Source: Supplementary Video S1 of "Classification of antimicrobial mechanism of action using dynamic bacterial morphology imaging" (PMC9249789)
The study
The authors film live Bacillus subtilis stained with a membrane dye and a nucleoid dye, and test whether changes in single cells over time can be used to sort antimicrobials by mechanism of action (cell membrane, cell wall, protein, DNA or RNA).

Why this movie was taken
It is the solvent control (1% DMSO, no antimicrobial) for a set of six movies; the other five each show one antimicrobial. Strain 168 cells in early exponential phase lie on an LB agarose pad containing both dyes. FM4-64 (red) labels the cell membrane, including septa; SYTO-9 (green) labels the nucleoids. Single merged panel, spinning disk confocal; the analysed images are maximum projections of z-stacks. One frame every 3 min for 60 min, 21 frames; clock at top left in hh:mm:ss. DMSO was added after 6 min through a well in the pad. The scale bar is unlabelled in the frames; probably 5 µm, as in the matching figure.

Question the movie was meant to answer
How do cell length, membrane staining and nucleoid staining behave over an hour under the imaging conditions when only the solvent is added?

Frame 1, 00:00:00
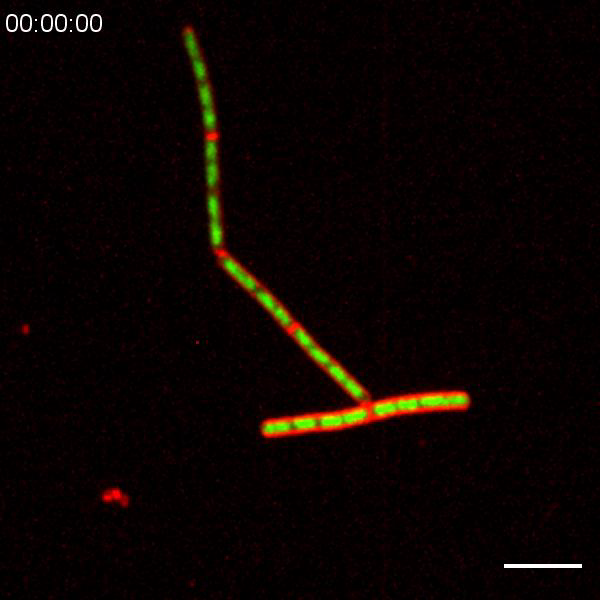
These Bacillus subtilis cells are growing as chains: after a septum divides the cytoplasm, daughters stay joined until autolysins split the shared wall. FM4-64 inserts into the membrane and outlines each cell, with strong bands where a septum lays two membranes side by side. Three such bands divide the long chain into four cells, and one divides the shorter, touching chain into two. The sharp bend in the long chain falls at a septum, probably where wall splitting has begun to make a hinge.

SYTO-9 marks several compact nucleoid masses per cell, separated by DNA-poor gaps. In rich medium, B. subtilis starts new replication rounds before earlier ones finish, so cells of this length, about 6 to 8 µm if the bar is 5 µm, are expected to carry several chromosome copies, partly segregated. Most gaps lack a septum, so these cells have segregated DNA ahead of their next divisions.

The state is that of healthy, exponentially growing cells: smooth, continuous membranes and regularly spaced nucleoids. The shorter chain stains more strongly with both dyes, probably from uneven dye access or focus. DMSO has not yet been added; the experiment asks whether growth, septation and segregation continue with solvent, dyes and repeated illumination alone.

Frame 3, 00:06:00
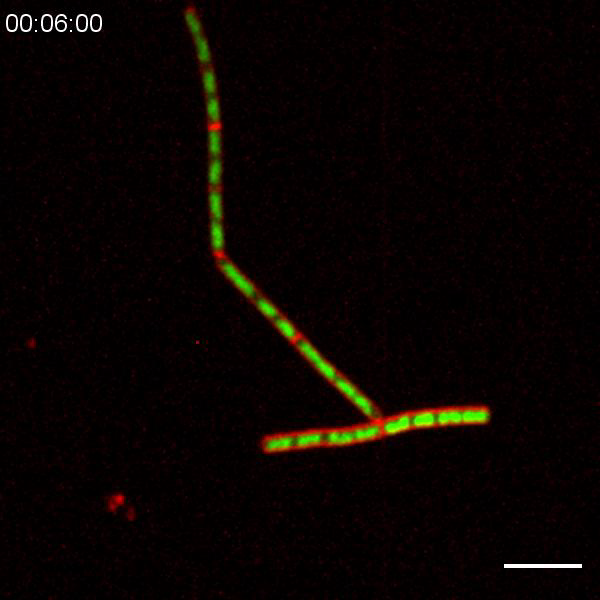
The cells are elongating while still joined: both chains are about 9% longer after 6 min, which would give a doubling time near 45 to 50 min if sustained. All four cells of the long chain contribute, with no obvious change in width, as expected when wall synthesis inserts material along the cylinder. In B. subtilis, MreB-associated complexes guide this synthesis while turgor stretches the wall.

Segregation is keeping pace. DNA-poor gaps have widened from about 0.5 to 0.8 µm at the middle of two cells: the long chain's free end cell and the cell on the short-chain side of the bend. These are probably upcoming division sites. The cell on the other side of the bend already had such a gap, and the faint FM4-64 signal there could be an early septum, but no new complete band has formed, and no chain has separated.

FM4-64 has faded along the short chain. Non-cellular dye clumps have also dimmed, so bleaching or a focus change is likelier than membrane damage. DMSO is only now being added, so this interval is the untreated baseline.

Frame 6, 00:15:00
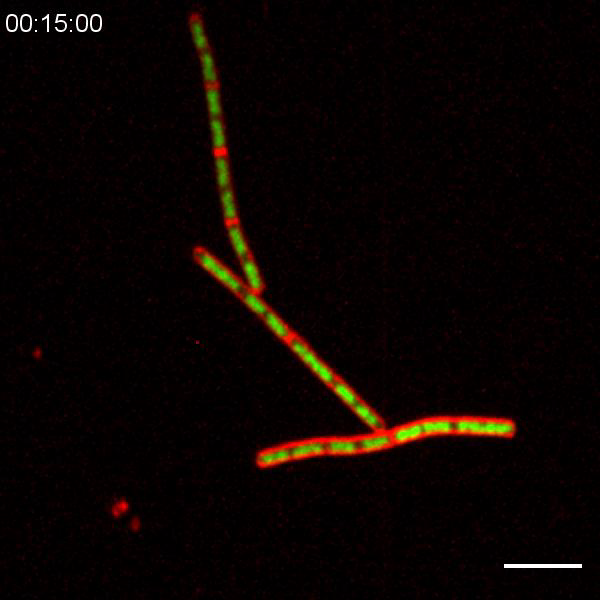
The long chain has broken at its bend and its cells keep dividing, so the cell cycle continues after DMSO addition. Separation was complete by 9 min, supporting the earlier hinge reading; autolysins probably cut the last shared wall. Both new poles are sealed by continuous membrane, and elongation is now driving the two cell pairs past each other.

In the upper pair, each cell has built an FM4-64 band at midcell, in a gap between nucleoids. The cell nearer the break led, with a band already rising at 6 min, confirming the suspected early septum; its sister's band appeared at 12 min, about 6 min later. In B. subtilis, FtsZ directs this ingrowth, while nucleoid occlusion and the Min system help confine it to DNA-free midcell. In the lower pair, only the cell nearest the short chain shows the faint start of a midcell band, so sisters are not synchronous.

All three pairs lengthened about 13 to 16% in 9 min, holding the earlier growth rate. FM4-64 has rebrightened on cells and dye clumps alike, so the previous dimming was probably focus rather than bleaching.

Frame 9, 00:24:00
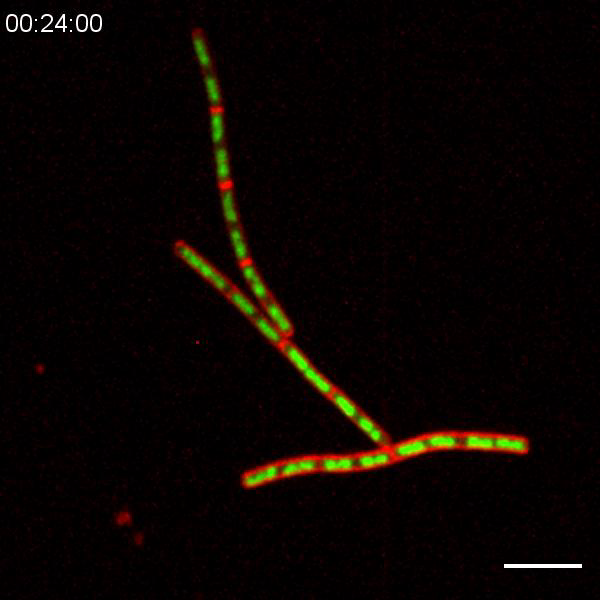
Growth and division continue 18 min after DMSO addition. Every pair lengthened about 11 to 13% in 9 min, close to the earlier rate, with no swelling.

In the upper pair, the midcell FM4-64 bands now nearly match the old septum between the sisters, so both divisions are probably closing, making a chain of four. In the middle pair, the cell nearest the short chain has built its own band in a DNA-poor gap; its sister shows at most a faint one. The short chain has wide midcell gaps but no clear bands, so segregation is again running ahead of septation. Nucleoids are splitting into more distinct lobes, consistent with continued replication and segregation.

Once drift is allowed for, the middle pair has advanced mostly at its free pole, probably because its other end abuts the short chain. The upper pair's new pole has slid along it as both elongate.

FM4-64 again dims on cells and dye clumps together, which argues against membrane damage.

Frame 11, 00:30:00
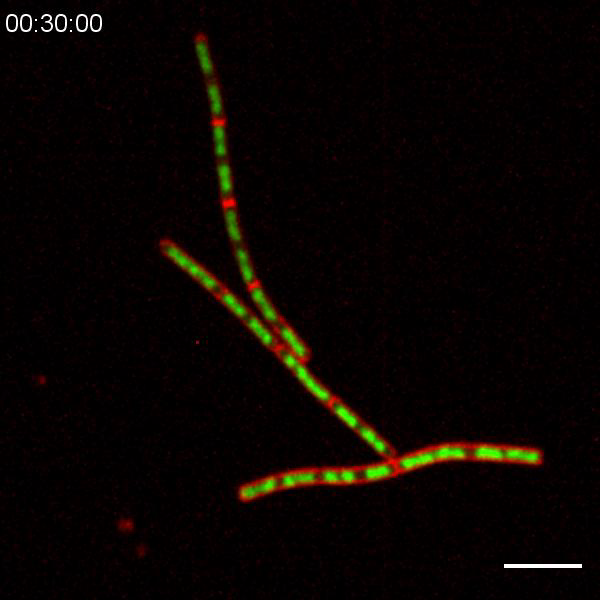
The cells are spending this interval on elongation and septum maturation: all three chains lengthened, by about 6 to 9% in 6 min. That is close to the earlier rate, so 24 min with DMSO has had no clear effect on growth.

In the upper chain, the three FM4-64 bands are now similarly strong, consistent with a chain of four closed cells that still share walls. Each daughter already holds two nucleoid masses with a DNA-poor gap between them, so segregation for the next division is under way. In the middle pair, the second cell now shows a modest midcell band, lagging its sister. The short chain has widened its DNA-free gaps without a clear new septum, so nucleoid clearance alone is probably not sufficient to trigger constriction.

No chain has separated. The upper chain's new pole has slid roughly 2 µm further along the middle pair, past its central septum, as both elongate in opposite directions.

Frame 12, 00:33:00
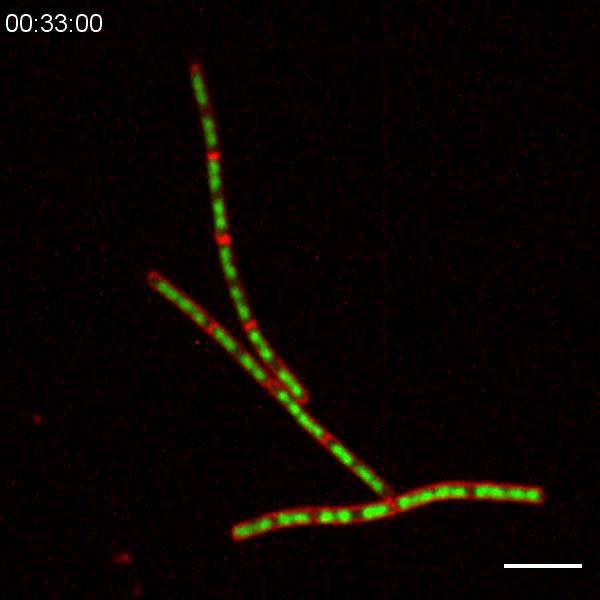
The cells mostly kept elongating over this interval, with septation advancing at one site. The upper and middle chains lengthened by about 4% in 3 min and the short chain by about 3%. Over one frame step these differ by little more than measurement error, and they fit the earlier doubling time of about 50 min, 27 min after DMSO addition.

In the middle chain, the cell at the free end has strengthened its midcell FM4-64 band, so its late septum has caught up with its sister's in brightness. In that sister's half nearer the upper chain's pole, SYTO-9 now separates into smaller lobes, as expected if replicated origin regions are moving apart.

In the short chain, one cell now shows a faint FM4-64 bridge across its midcell DNA-poor gap, perhaps a septum just starting, though its bright side membranes make weak bands hard to judge. Relative to the drifting dye clumps, the middle chain's free pole advanced about 0.6 µm while its other end barely moved, supporting the idea that the short chain blocks it. No chain separated.

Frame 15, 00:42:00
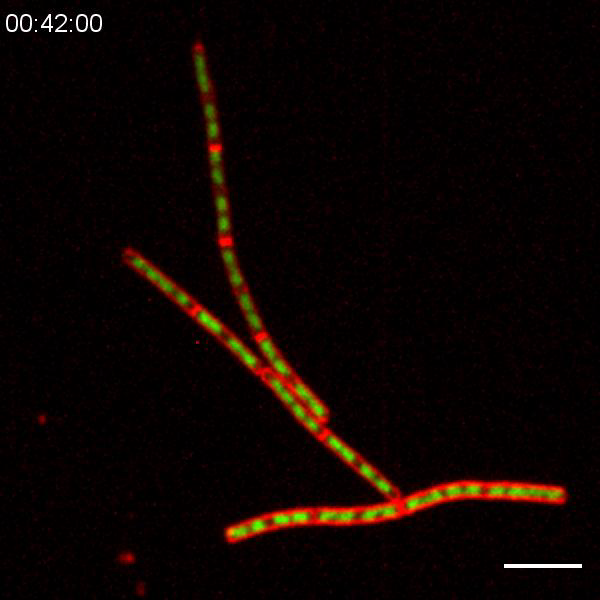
The middle chain is starting to come apart at its old central septum while its cells keep elongating, 36 min after DMSO addition. That septum was a compact band square across the chain; it is now weaker and slanted, and the nucleoids on either side stand about 1.6 µm apart. The two halves have shifted slightly sideways, so wall splitting has probably begun there, but no chain has fully separated.

The upper and middle chains lengthened by about 13% in 9 min, holding the doubling time near 50 min. The short chain gained about 9%, perhaps slightly slower, with uniform width. Both younger septa of the middle chain keep clear FM4-64 bands. The upper chain's pole has slid roughly 2.7 µm further and lies beside one of them, which may exaggerate its brightness. The short chain's nucleoids form more, smaller lobes, but its faint midcell bridge has not strengthened.

FM4-64 has risen by about 1.4 to 1.7 times on the cells and as much on the dye clumps, so focus or illumination explains it better than uptake. SYTO-9 fell by about a fifth in the upper chain; bleaching or dye displacement is possible. Nucleoids remain segregated and growth continues, so dye loss does not mean DNA loss.

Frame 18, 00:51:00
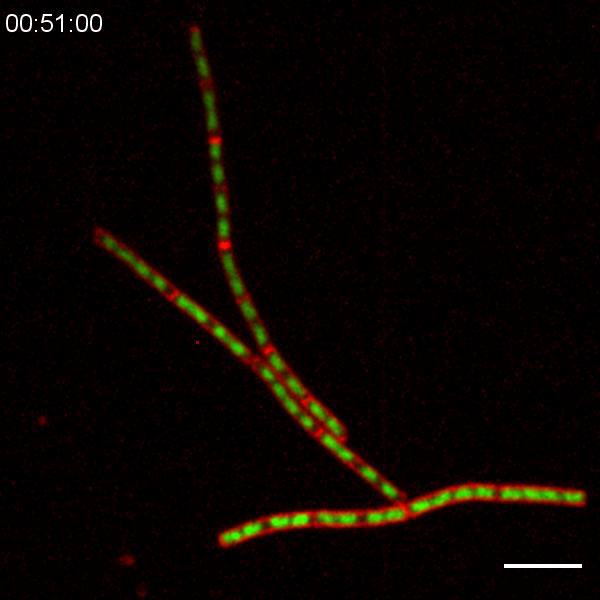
The upper chain is starting its next round of division, 45 min after DMSO addition. Its end cell, lying along the middle chain, has built a midcell FM4-64 band in the gap between nucleoids, visible from about 48 min, though part of that signal may come from the adjacent membrane. The cell joined to it has a similar, slightly weaker band and no such neighbour along its middle. Both descend from the sister that septated first, about 40 min earlier, so they probably kept its lead; the other two cells show only faint signal. The middle chain's cell touching the short chain, again from the earlier-septating sister there, has a faint midcell band of its own just ahead of the upper chain's pole.

The upper and middle chains lengthened by about 12%, still near a 50 to 55 min doubling time. The short chain gained about 9%, a doubling time near 75 min since 30 min. One of its cells keeps a faint midcell bridge and the other may have begun one.

The upper chain's pole has now passed the middle chain's septum, whose band remains, so that septum is real. The middle chain's old central septum has dimmed further and the chain kinks there by about 10 degrees, supporting gradual wall splitting.

FM4-64 has dimmed again on cells and clumps, as focus or illumination would produce.

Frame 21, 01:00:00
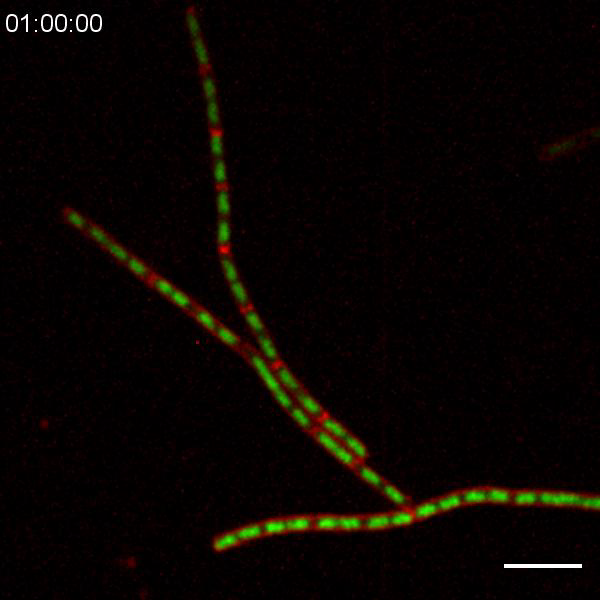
The upper chain has spread its second division round to all four cells, and the middle chain has entered its own, 54 min after DMSO addition. In the upper chain, FM4-64 marks the DNA-poor middle of each cell: clearest in the end cell, weaker in the others, probably septa at different stages that would turn four cells into eight. In the middle chain, the cell touching the short chain now has a definite midcell band, distinct from the upper chain's pole beside it, and a cell of the free half shows a faint one.

The upper and middle chains lengthened about 9 to 11% in 9 min, implying a doubling time near 60 min. That supports slight slowing, although each has more than doubled over the hour. The short chain's left cell gained only about 6%. At roughly 13 µm it has many separated nucleoids but only the same faint midcell bridge, so septation there has probably started and stalled or slowed. Heavier dye loading with illumination could contribute; bright side membranes might also hide a thin septum.

The middle chain's old central septum has lost its bright band, while a younger septum in the same chain keeps its own. The halves now meet at a kink of about 20 degrees, with tapered, slanted ends that slightly overlap, so they are probably separating, though complete release is not resolved. Thus solvent-control cells still grow, segregate and divide, with mild late slowing that cannot be assigned to DMSO alone.

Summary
Bacillus subtilis cells elongate by adding wall along the cylinder, segregate replicated nucleoids, then close septa in the DNA-poor gaps. Daughters stay chained until autolysins, known from other work, cut the shared wall. At 0 min, FM4-64 showed a chain of four cells and one of two. The long chain broke at its bent septum by 9 min. In its upper half, midcell septa began at about 6 min in one cell and 12 min in its sister, and looked closed by about 30 min. In its lower half, septation came later: one band was faint by 15 min and clear by 24 min, its sister's faint by 24 min and clear by 33 min. A second round began at about 48 min in the daughters of the earlier upper sister, reached all four upper cells by 60 min, and had begun in the lower half, so cells that began again took roughly 40 min from band to band. The lower half's old central septum slanted, kinked and lost its bright band from about 42 min, so it was probably splitting. Both halves reached about 2.2 times their starting length, with doubling time lengthening from about 50 to 60 min. The short chain slowed more, from about 50 to 75 min after 30 min, and made only faint midcell bridges.

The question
The movie answers it partly. Length is clear: chains elongated throughout (0, 15, 30, 42 and 60 min), while septation returned individual upper-chain cells to about 4 µm. The short chain's left cell instead grew from about 7 to 13 µm, so even solvent controls vary. FM4-64 kept outlining smooth, continuous membranes. Its brightness rose and fell with non-cellular clumps, with a net fade by 60 min; similar flicker and fading occur in the ampicillin, CCCP and chloramphenicol movies, so much of that change is probably optical or bleaching. SYTO-9 dimmed by about a third in the long chain's nucleoids, which stayed compact and segregated. With few cells, a 6 min baseline and no DMSO-free or low-light control, the late slowing cannot be assigned to solvent, dye, light or pad conditions. SYTO-9 alone can matter: 6 µM stopped E. coli growth in other work [PMC4243816].

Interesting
First, the brightly stained short chain elongated and segregated DNA, yet the faint midcell bridge seen from about 33 min hardly strengthened in 27 min. Septal constriction normally takes about 15 min in fast-growing B. subtilis [PMC8079713]. Dye or light stress may stall division, for example through the SOS-induced inhibitor YneA, which elongates cells while FtsZ rings still form [PMC6051672], or glare may hide the septum. Confidence is moderate to low. Titrating dye and light while imaging an FtsZ fusion and a yneA reporter would test this.

Second, septa present at 0 min split at very different times: the bent one by 9 min, the lower half's central one probably during the last 20 min, and the upper half's not within the hour. The upper half's septum also came to lie on a bend without dimming, so bending alone does not set the time. Septum age or autolysin supply may differ between cells; in B. subtilis, SigD drives autolysin genes and cell separation [PMC13277317]. The contrast is clear, the cause uncertain. A reporter for the separation enzyme LytF combined with controlled bending in microfluidics would separate these.

Third, in both halves the first cell to begin the second round descended from the earlier-dividing sister, suggesting that division timing carries over between generations. Confidence is low to moderate, from two lineages, one with a daughter that had not begun by 60 min, and near a neighbouring membrane. Tracking FtsZ and replisomes in many lineages would test it.

